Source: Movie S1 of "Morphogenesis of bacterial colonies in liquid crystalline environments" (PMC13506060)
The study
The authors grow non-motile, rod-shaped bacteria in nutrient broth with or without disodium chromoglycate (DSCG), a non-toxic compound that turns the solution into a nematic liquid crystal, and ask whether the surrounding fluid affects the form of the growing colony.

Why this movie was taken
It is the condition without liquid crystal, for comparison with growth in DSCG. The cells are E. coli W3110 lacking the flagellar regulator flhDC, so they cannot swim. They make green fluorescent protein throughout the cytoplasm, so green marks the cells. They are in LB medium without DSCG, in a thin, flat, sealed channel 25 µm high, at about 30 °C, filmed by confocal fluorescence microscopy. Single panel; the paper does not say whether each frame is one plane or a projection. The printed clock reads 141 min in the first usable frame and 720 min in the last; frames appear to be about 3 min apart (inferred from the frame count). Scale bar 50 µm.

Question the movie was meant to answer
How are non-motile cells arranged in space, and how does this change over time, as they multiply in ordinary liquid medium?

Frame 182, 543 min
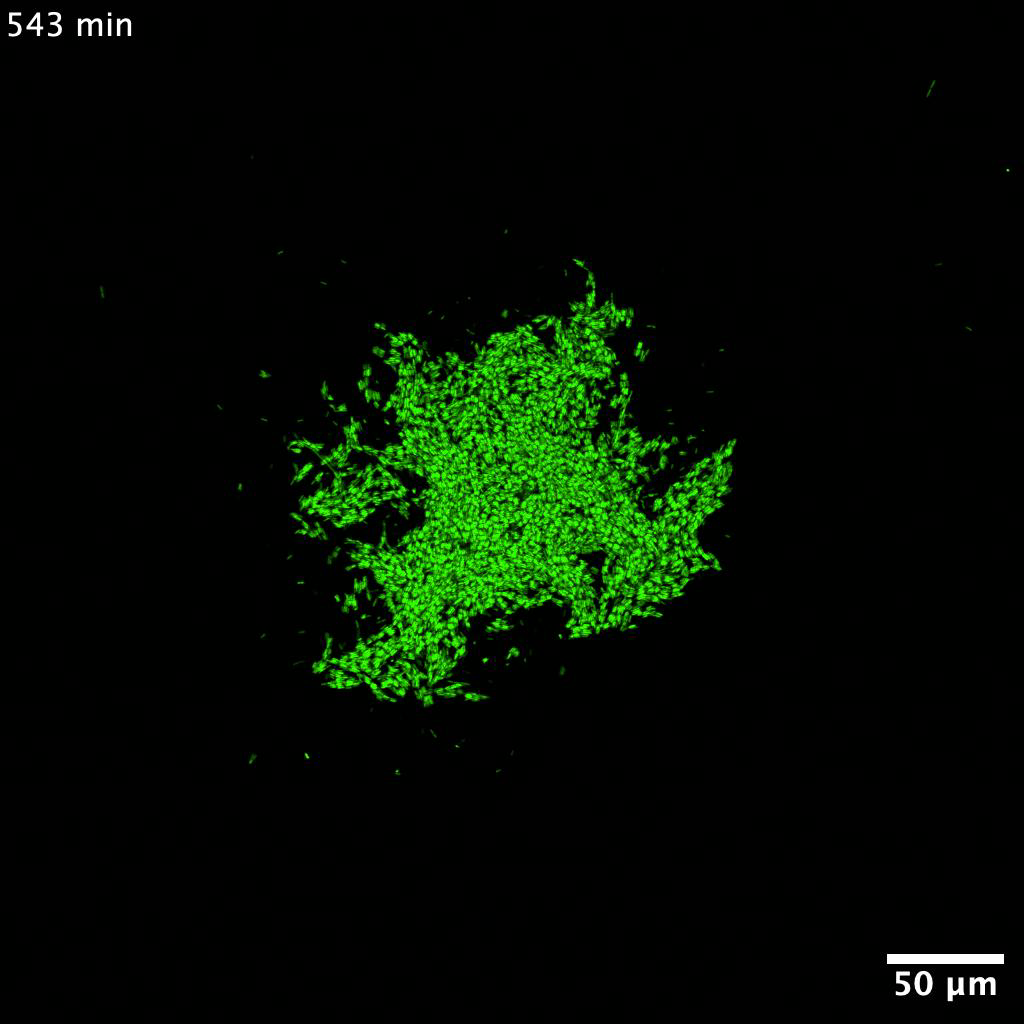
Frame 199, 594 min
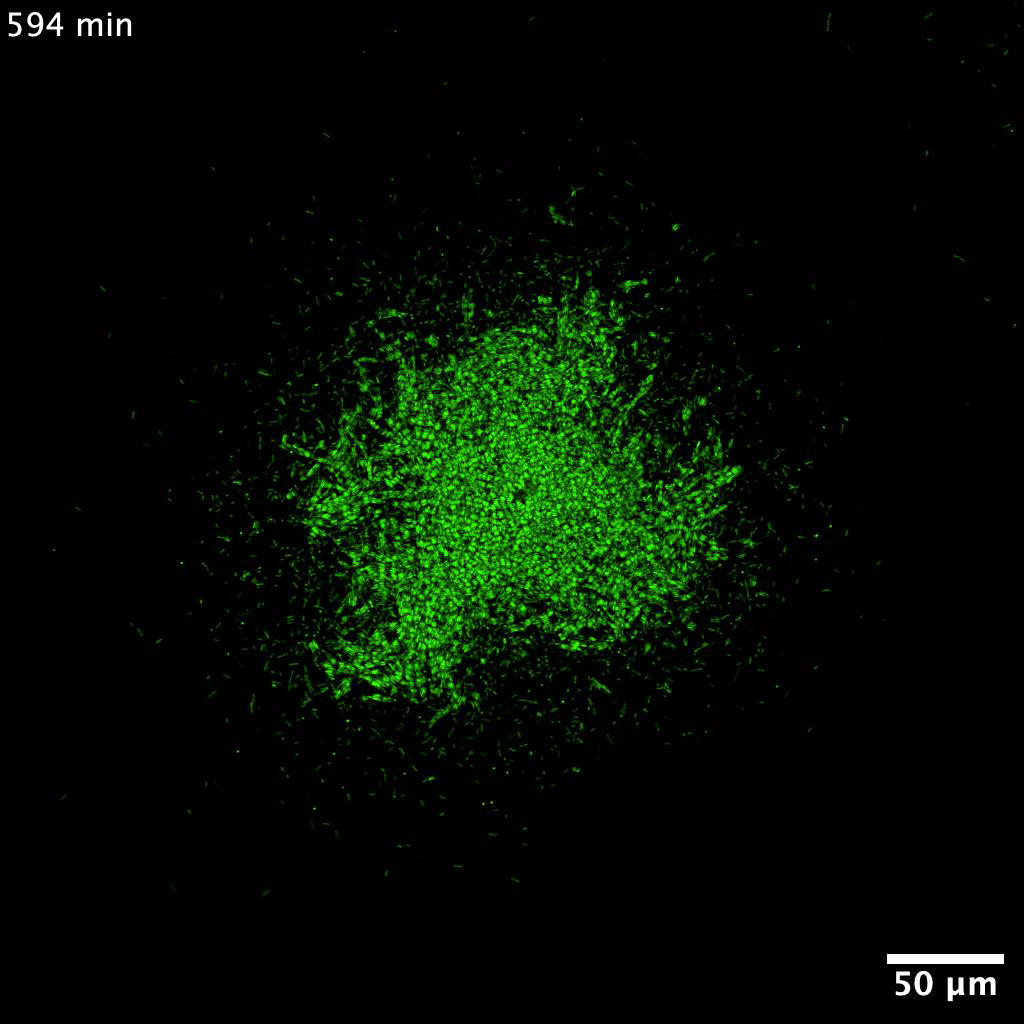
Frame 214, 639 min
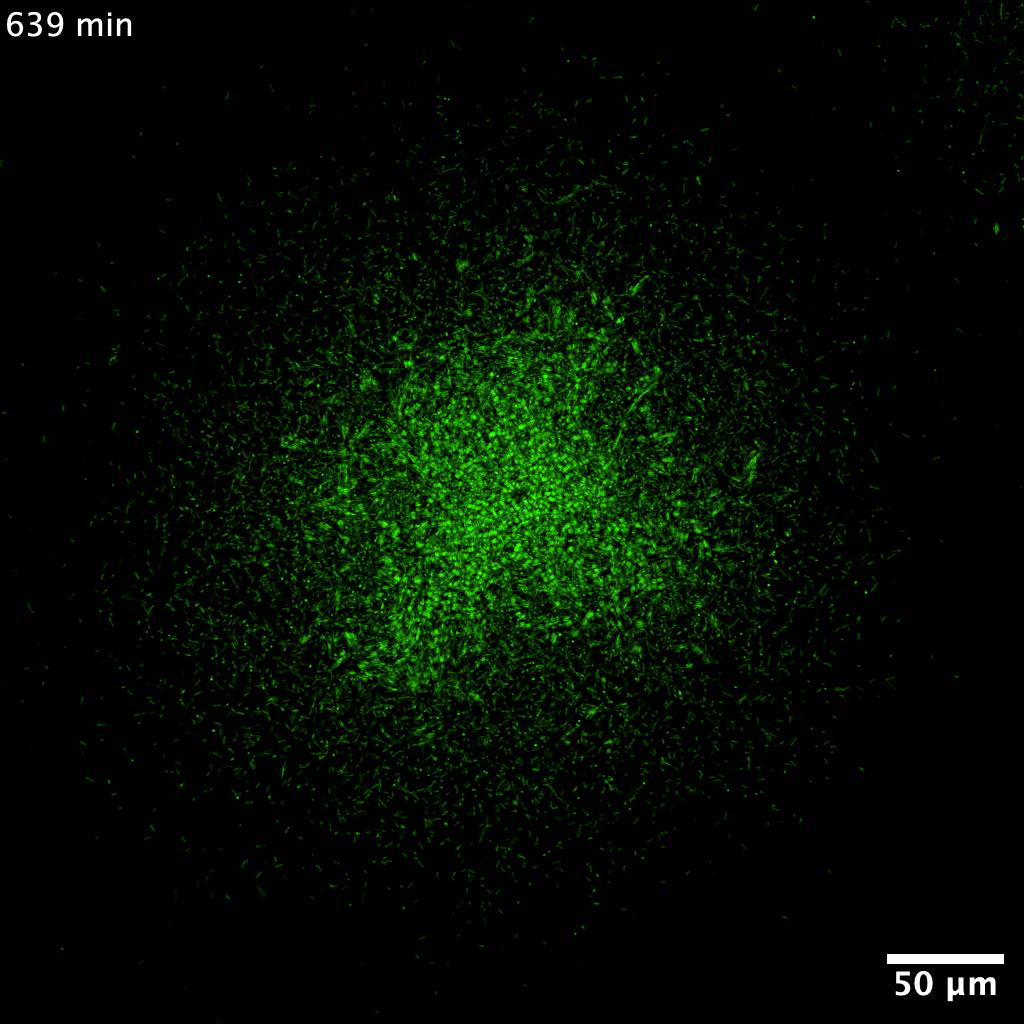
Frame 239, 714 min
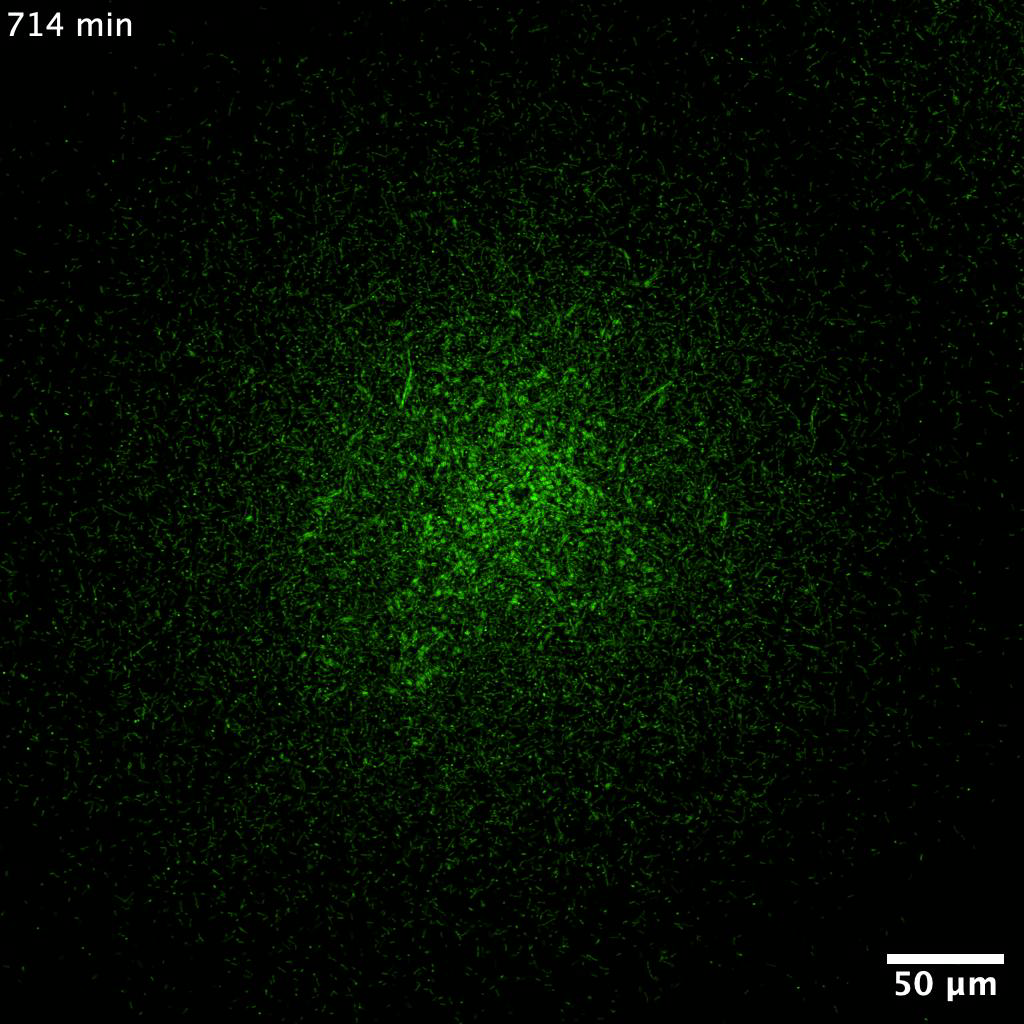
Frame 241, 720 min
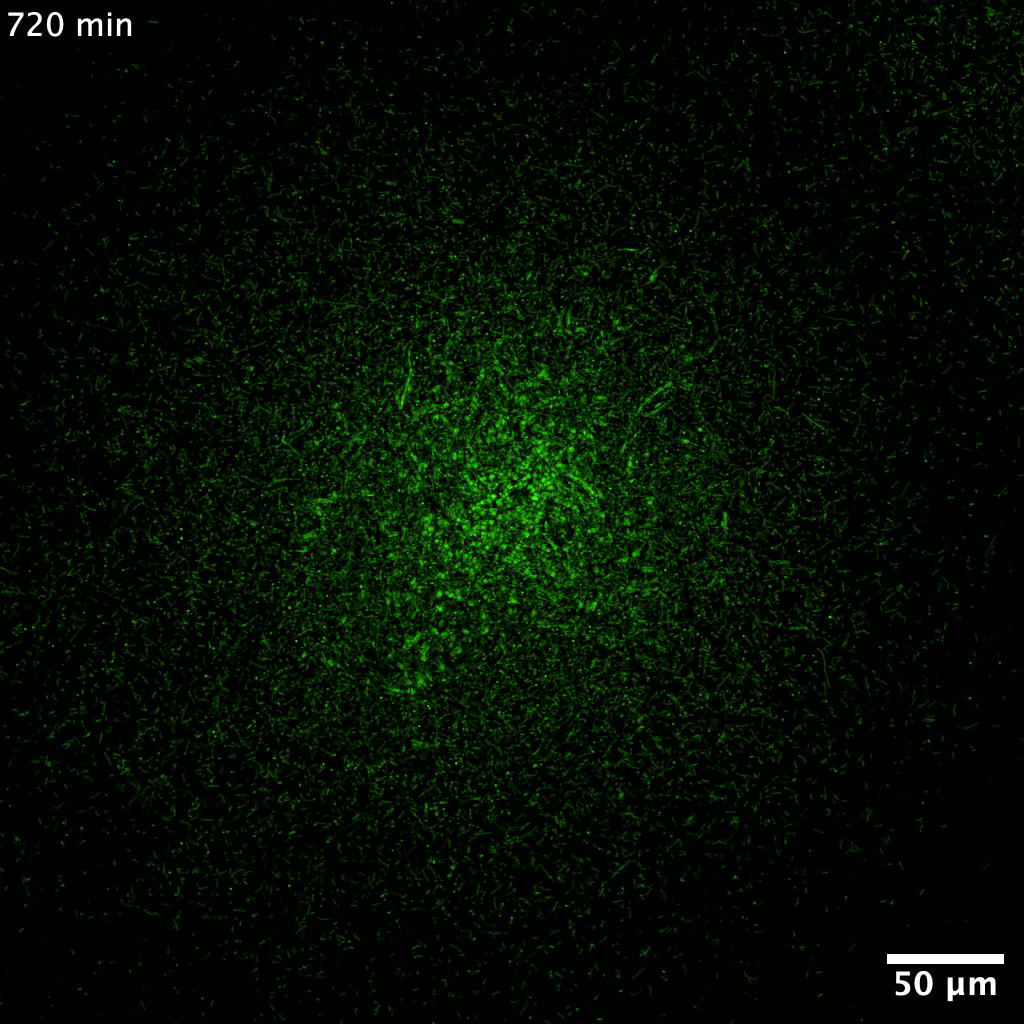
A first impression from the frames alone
Non-motile colony stays together for hours, then dissolves into single cells as growth appears to slow. Frames: offspring stay in one connected body until about 537-543 min. Single rods then appear on all sides, and by 714-720 min only a loose patch remains in a field-wide suspension. The earlier notes estimate that the halo first doubled every 10-12 min, faster than division allows, while total signal was nearly flat. Known: cells without FlhDC cannot swim, and free cells of this size diffuse tens of micrometres per hour. Inference: growth pressure alone would keep the body packed, so contacts between cells, or between cells and wall, probably weaken. Possible causes are starvation, low oxygen, regulated loss of an adhesin, digestion of a matrix, or smaller cells making weaker contacts. Without flagella, this looks like passive dispersal triggered by physiological state.

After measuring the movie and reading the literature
Stuck-together bacteria let go as growth slows
In one filmed colony, bacteria that cannot swim stayed together for about nine hours and then, around the time the colony stopped expanding, drifted off as shorter single cells in every direction.

What can be claimed is one event in one colony (1 of 1). Its cause is untested: there is no replicate, full-depth stack, medium change or adhesin mutant.

The first reader's description holds. E. coli that cannot swim multiply as one connected body until about 525-540 min; the largest connected object holds about 95% of the imaged cell area, with a few stray cells around it. Single cells then appear on every side. Those more than 5 um from the old outline rise from 26 at 525 min to 176 at 555, 801 at 585 and 7,553 at 720, at first doubling every 10-14 min, too fast for division. They are densest at the body edge and similar in four quadrants. The core loses about half its signal while the total stays flat. Cells leave the body and spread outward.

A jump in the film at 450-453 min comes about 75 min earlier. During release, sampled frames show no drift and the core keeps its fine detail. Depth is unknown.

Whether growth slows is less certain. Signal flattens after about 510 min. In-plane expansion drops from 0.21-0.36 per hour before 490 min to 0.09 at 522 and 0.03 at 558, though this measure under-reads growth. Isolated cells shorten from 3.7-4.1 um to 2.4 around release and 1.9 later, as cells entering stationary phase do (established knowledge). Against this, detected cells keep doubling about every 52 min, partly because packed cells become countable on leaving. So division may continue, making smaller cells. The first drop in length spans the film jump, and core texture was already becoming finer at 426-444 min, while growth was fast; tilted or crowded cells could contribute.

My preferred reading, about 55%, is that slow growth is followed by weaker attachment, and Brownian motion does the rest. That cells were held earlier is a strong inference, since few left although open fluid surrounded them. Starvation, low oxygen, adhesin loss, smaller contact area and spilling of upper-layer cells remain open.

The source paper reports the end state, cells that 'diffuse apart, eventually forming an isotropic dispersion', as a continuous process. Fig. S4 stops at 350 min; Fig. 1A could not be opened. No other movie tests the event.

The nearest paper is on P. putida, which disperses at the onset of stationary phase. V. cholerae needs swimming to exit, and W3110 aggregates disperse by losing chemotaxis. What is left is a modest new case without flagella.

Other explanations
Rivals 1 and 3 can act together, so values are not exclusive.
1. Smaller cells alone hold less well, no regulated change: about 0.4 as a contributor. For: length halves, beginning before release. Against: the first drop spans the 450-453 jump; released cells may be a selected subset.
2. Focal plane moved, or the body persists at another depth: about 0.08. For: unknown depth, jump at 450-453. Against: no sampled shift and retained detail during release, smooth gradient from the edge. Full-depth stacks, the decisive test, do not exist.
3. Upper-layer daughters with no wall contact spill from a crowded 3D colony, no physiological trigger: about 0.3. For: in-plane expansion slows as the colony thickens; one plane would saturate; core grain shrinks early, as tilted cells would give. Against: core signal itself halves.
4. Growth continues and fluorescence is flat because GFP matures poorly or bleaches: about 0.2. For: detected cells double in about 52 min; object signal falls about fourfold. Against: length also halves; expansion of the body stops, though outward loss of cells could lower that too.
5. Flow or disturbance: about 0.04. Against: near-equal quadrants, no drift.
6. Division of cells already outside makes the halo: about 0.03. Against: 10-14 min doublings, steep edge gradient.

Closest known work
Nearest: PMC5741744 (passages opened), P. putida biofilms disperse at onset of stationary phase through the stringent response and LapA cleavage. Same: release linked to growth slowing. Differs: bulk assay, motile species, flagellar FliA in the circuit. What is left as new: a single-cell-resolved example in a non-flagellated E. coli microcolony in still liquid, n = 1, cause untested.
PMC7768729 (passages opened): V. cholerae dispersal imaged live; swimming crucial for exit. Differs: here non-swimming cells leave, but probably from a body with much less matrix (inference).
PMC5056481 (passages opened): W3110 aggregates disperse after about 2 h through loss of chemotaxis; non-chemotactic aggregates stay constant over 5 h. Same parent strain name; differs in needing motility.
PMC5856753 (passages opened): polar adhesion shapes E. coli microcolonies; growth stress can detach cells. No late dissolution in passages read.
PMC10617509, PMC3419228 (abstracts in search only): respiratory inhibition or glucose starvation disperses P. aeruginosa biofilms.

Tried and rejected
Rejected as sole causes: defocus or drift, flow, division outside the body.
Weak or contrary measures: fixed-threshold size was biased by brightness, replaced by half-maximum size. Texture strain under-reads growth (0.21/h at 396 min) and is not a growth rate. Constant-source diffusion fits give no stable D (0.06 to 0.6). Core correlation falls gradually (0.83 at 528, 0.62 at 624) and dates nothing. Peak counts undercount packed cells, so their 52-min doubling is partly cells becoming visible on leaving, yet it cannot be used to claim that division stopped. Core grain was shrinking by 426-444 min, earlier than slowing.
Could not be run: depth check, replicate, medium exchange, adhesin mutants, viewing Fig. 1A. Ten searches found no report of non-flagellated E. coli microcolonies dissolving as growth slows; weak evidence of absence.

